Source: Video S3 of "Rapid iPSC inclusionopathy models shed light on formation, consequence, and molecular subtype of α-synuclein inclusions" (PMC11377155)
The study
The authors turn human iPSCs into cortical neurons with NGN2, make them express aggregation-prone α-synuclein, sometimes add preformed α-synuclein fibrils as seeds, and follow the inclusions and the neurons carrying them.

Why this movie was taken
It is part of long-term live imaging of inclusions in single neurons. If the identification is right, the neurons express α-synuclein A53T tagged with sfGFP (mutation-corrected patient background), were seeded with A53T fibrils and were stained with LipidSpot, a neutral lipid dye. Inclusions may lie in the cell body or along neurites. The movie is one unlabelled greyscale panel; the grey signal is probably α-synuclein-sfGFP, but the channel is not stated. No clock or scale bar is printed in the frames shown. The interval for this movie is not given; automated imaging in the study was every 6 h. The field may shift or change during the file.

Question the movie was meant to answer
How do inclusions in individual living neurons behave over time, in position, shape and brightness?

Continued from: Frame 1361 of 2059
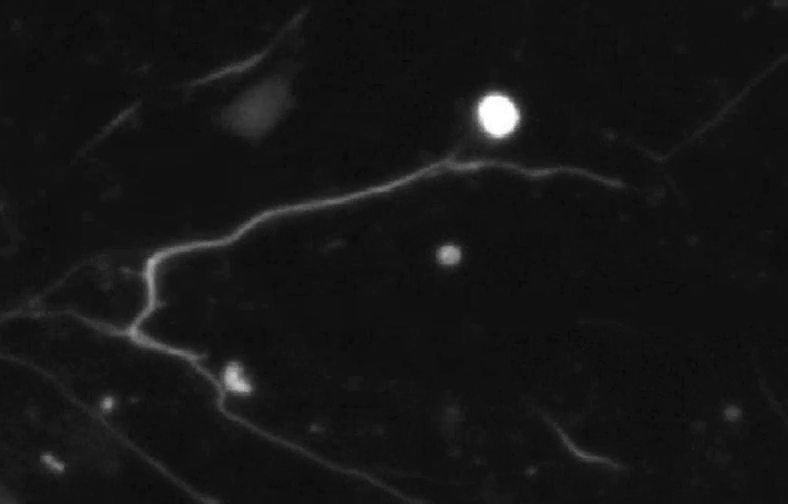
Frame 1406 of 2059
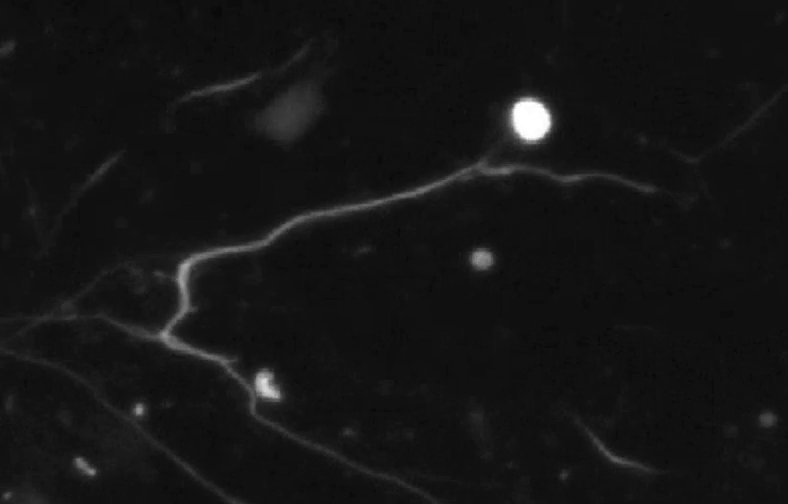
The neurite beside the surviving dim soma keeps reorganizing, with its α-synuclein-filled stretches displaced outward, away from the soma. Only one new image separates the two states, so the pace within the step is unknown. Measured against the soma, the near stretch now ends farther out in a faint hook, the isolated straight segment lies beyond its previous position, and the gap between them has widened. Because both stretches moved the same way, brightening in place, one of my earlier options, is less likely. The neurite is probably being drawn or sliding outward under tension, perhaps by a moving tip or contracting contacts, though bulk movement of labelled contents inside a thin, dim tube would look similar. The process that slid in beneath the collapsed neuron earlier behaved in the same way. A break remains possible but unproven. The segment's outer end now meets a faint process that was already there, a possible attachment point.

The soma itself stays put and diffuse. The collapsed neuron keeps one compact body without polar deposits, its fork holds position, and the lobed remnant's notch opens slightly without travel. The host-cell failure is therefore stable while neurite rearrangement continues nearby.

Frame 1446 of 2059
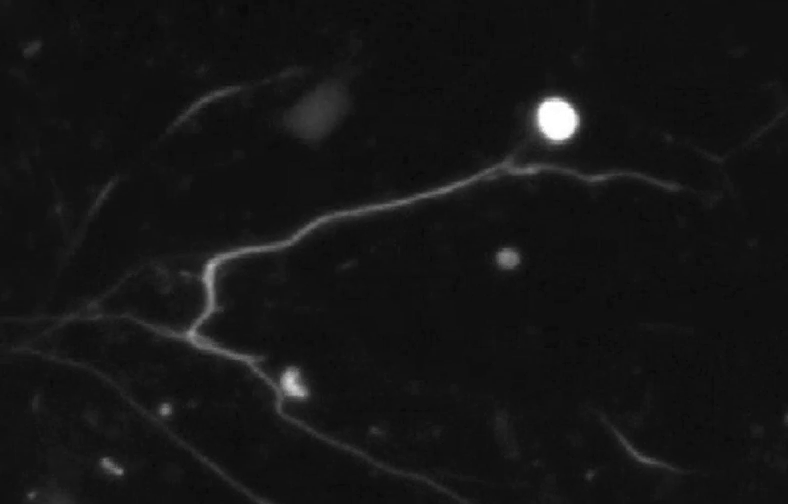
The neurite beside the dim elongated soma is still shifting its α-synuclein-filled stretches outward, while the rest of the culture holds still. Measured against that soma, the near stretch has advanced again, and its faint hook has become a smooth curve pointing toward the isolated segment. That segment's inner end has also moved outward, but its outer end stays close to the faint process it had met, so its visible length is shorter. The two stretches now follow one arc, which suggests a single neurite with a thin, dim part between them. The curve fits labelled cytoplasm or membrane sliding along a tube, or a relaxing neurite, better than the taut pulling I favoured earlier. A break is still possible.

The collapsed neuron keeps its saturated body without growth or polar deposits, and its fork and thickened stretch are fixed. The lobed structure closes its notch partly, in place, as it has before. No new inclusion appears in the dim soma.

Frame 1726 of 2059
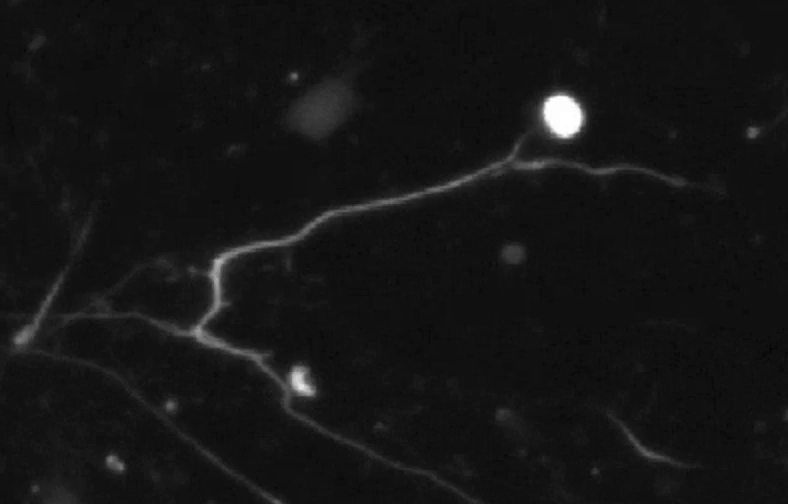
The neurite beside the dim soma is withdrawing from its neighbourhood. Its two labelled stretches first join into one continuous strand, which then slides steadily outward and shortens as its trailing end retreats and its leading end gathers into a bright swelling at the distant neurite junction. The join makes a break within it unlikely. My assignment of it to the dim soma also looks wrong: it is probably a passing neurite pulling back after losing adhesion, or a detached piece, with cytoplasm collecting in the swelling. The dim soma stays diffuse; a spot appearing beside it could be left-behind neurite material or debris.

Beyond the winding process's far end, a V-shaped neurite disappears, leaving a straight arm tipped by a spot, as a retraction bulb would look.

The side branch to the collapsed neuron gradually brightens and now nearly reaches its body, supporting the view that it is that cell's old axon root. The body stays saturated, without growth or polar deposits. The smaller round body loses more than half its signal while the dim soma and neurites hold theirs, so it is probably losing protein, though sinking from focus is possible. A small smudge gathers where another dim soma faded away earlier, probably its debris.

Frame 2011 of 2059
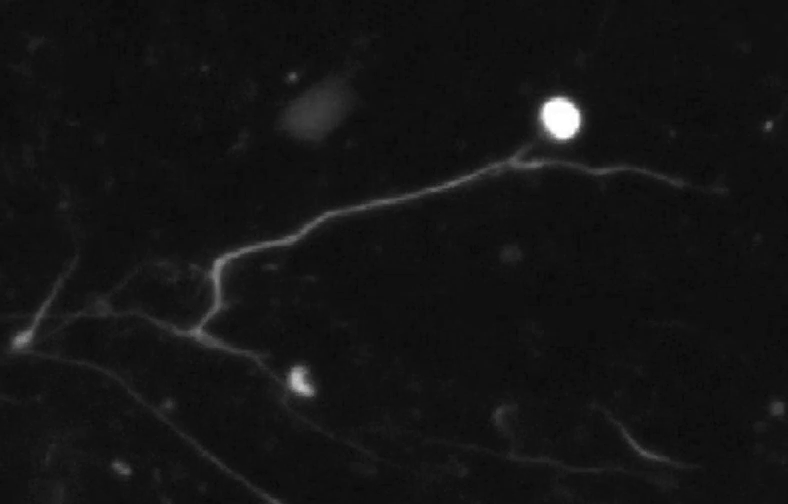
The neurite mesh keeps losing or releasing arms, while the failed neuron stays as it was. The passing neurite beside the dim soma continues to withdraw: its free end shortens steadily toward the swelling, which stays anchored at the distant junction. The spot I read as a retraction bulb slides outward early, then stops as its trailing arm disappears, strengthening that reading.

Past the lobed remnant, the neurite dims, loses much of its kink and gradually swings sideways. A faint strand now continues nearby and meets a curved segment that stands where a dim soma faded away earlier, so that segment is probably the dead cell's remains caught on the strand. The neurite probably lost an adhesion and was pulled onto a new course, with less tagged protein inside; whether it continues into that strand is unclear.

The collapsed neuron's side branch swings closer to the passing process and fades just short of the body, so a continuous connection remains unproven. The branch may be zippering onto the process. The body stays saturated, without growth or polar deposits. The smaller round body fades further, fitting protein loss, though sinking from focus is possible.

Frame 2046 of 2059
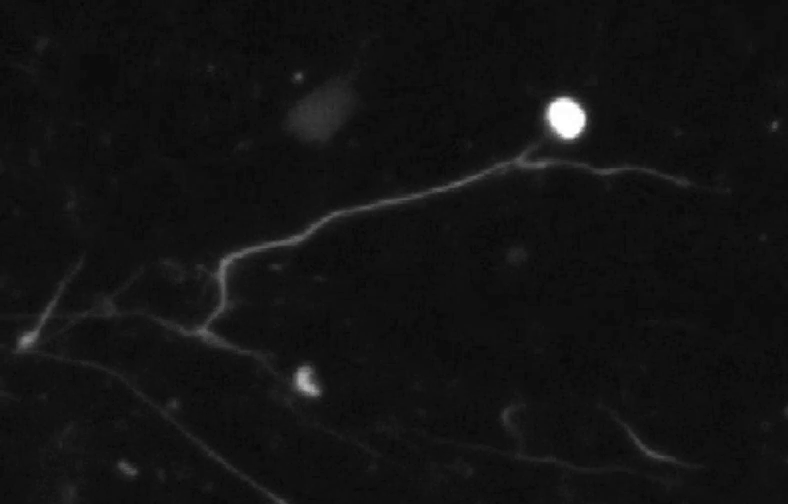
The culture is essentially at rest over this short interval, since the neurons and neurites shift together with the field and keep their relative positions. The passing neurite's free end stays the same distance from its anchored swelling, so its withdrawal is paused or too slow to see here. The side branch holds its angle at the fork and still fades short of the collapsed body, so there is no further sign of zippering and no proof of a connection.

The strand beyond the lobed structure becomes fainter, but the winding process and dim soma fade slightly too, so focus or bleaching explains this better than selective loss of α-synuclein.

The collapsed neuron keeps its saturated, slightly oval body without growth or renewed polar deposits. Its end state has therefore lasted far longer than the loss of its polar inclusions took. This fits an irreversible change such as a condensed nucleus or shrunken soma, although no death marker confirms it. The dim soma remains free of visible inclusions.

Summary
Α-Synuclein-sfGFP (probable label) is normally soluble; A53T and fibril seeds favour its assembly into inclusions, which chaperones and degradation oppose. At frame 1 one neuron carried two dense deposits at opposite poles of its soma, a compact bright cell was packed with signal, and several dim neighbours held only diffuse protein. Until about frame 391 the polar deposits stayed in place but repeatedly spread and gathered. By frame 476 the diffuse pool had condensed into a round body, and by frame 601 both deposits had gone, with at least a third of the cell's signal. The round body persisted to frame 2046 without polar deposits; its brightness and apparent width followed those of the whole field. The compact bright cell dimmed by frame 476 and was missing at frame 961. Dim neurons failed too: one broke up (frames 236–476) into a remnant that later brightened, and another faded almost to background (721–1086). One dim soma stayed intact and free of visible inclusions throughout. Neurites slid and withdrew (721–961 and 1361–2011). The file shows about 50 separate images, each held for some 40 frames; at the study's usual six-hour spacing that would be about 12 days, but no clock confirms it.

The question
The movie answers partly. In the one neuron followed well, inclusions held position but changed shape (frames 1–391), then dimmed and disappeared in place (476–601), so they were not permanent. Their loss accompanied condensation of the cell's α-synuclein into one body, which suggests host-cell collapse rather than healthy clearance; which came first is unclear. Failure was not confined to cells with visible inclusions, so one host neuron cannot show that its inclusions killed it. A point-like deposit stayed fixed from early in the movie to the end while the soma beside it faded, but it dimmed late. Saturation hides brightness changes, focus and field shifts interrupt tracking, and no death, nuclear or aggregate marker is visible.

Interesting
1. Both polar inclusions faded together as the round body formed (frames 391–601), while the cell's total signal fell and the axon's rose. Protein was probably both lost and redistributed. Tagged α-synuclein can occupy nuclei in mouse neurons [PMC9736441], so the body may be a condensed nucleus. I am fairly sure of the sequence, unsure of the mechanism. Test with a nuclear marker, a membrane-integrity dye, photoconvertible α-synuclein and unsaturated z-stacks.

2. Cells ended in different ways. The two-pole neuron and one dim neuron left bright compact bodies, whereas another dim soma lost its diffuse signal. Retained protein may be aggregated or still enclosed, while soluble protein leaks from a ruptured cell. The outcomes are clear; the cause is a guess. Test with FRAP, phospho-S129 or amyloid staining, detergent extraction and a death dye, comparing many cells with and without inclusions.

3. Nearby neurites slid lengthwise and withdrew, one beneath the collapsed cell (721–961) and one past the surviving dim soma (1361–2011). Lost adhesion or altered tension as neighbours die could explain this; a link to any one failed cell is unproven. Movement is fairly certain. Test with sparse membrane labels, laser cutting of single arms and inclusion-free cultures.

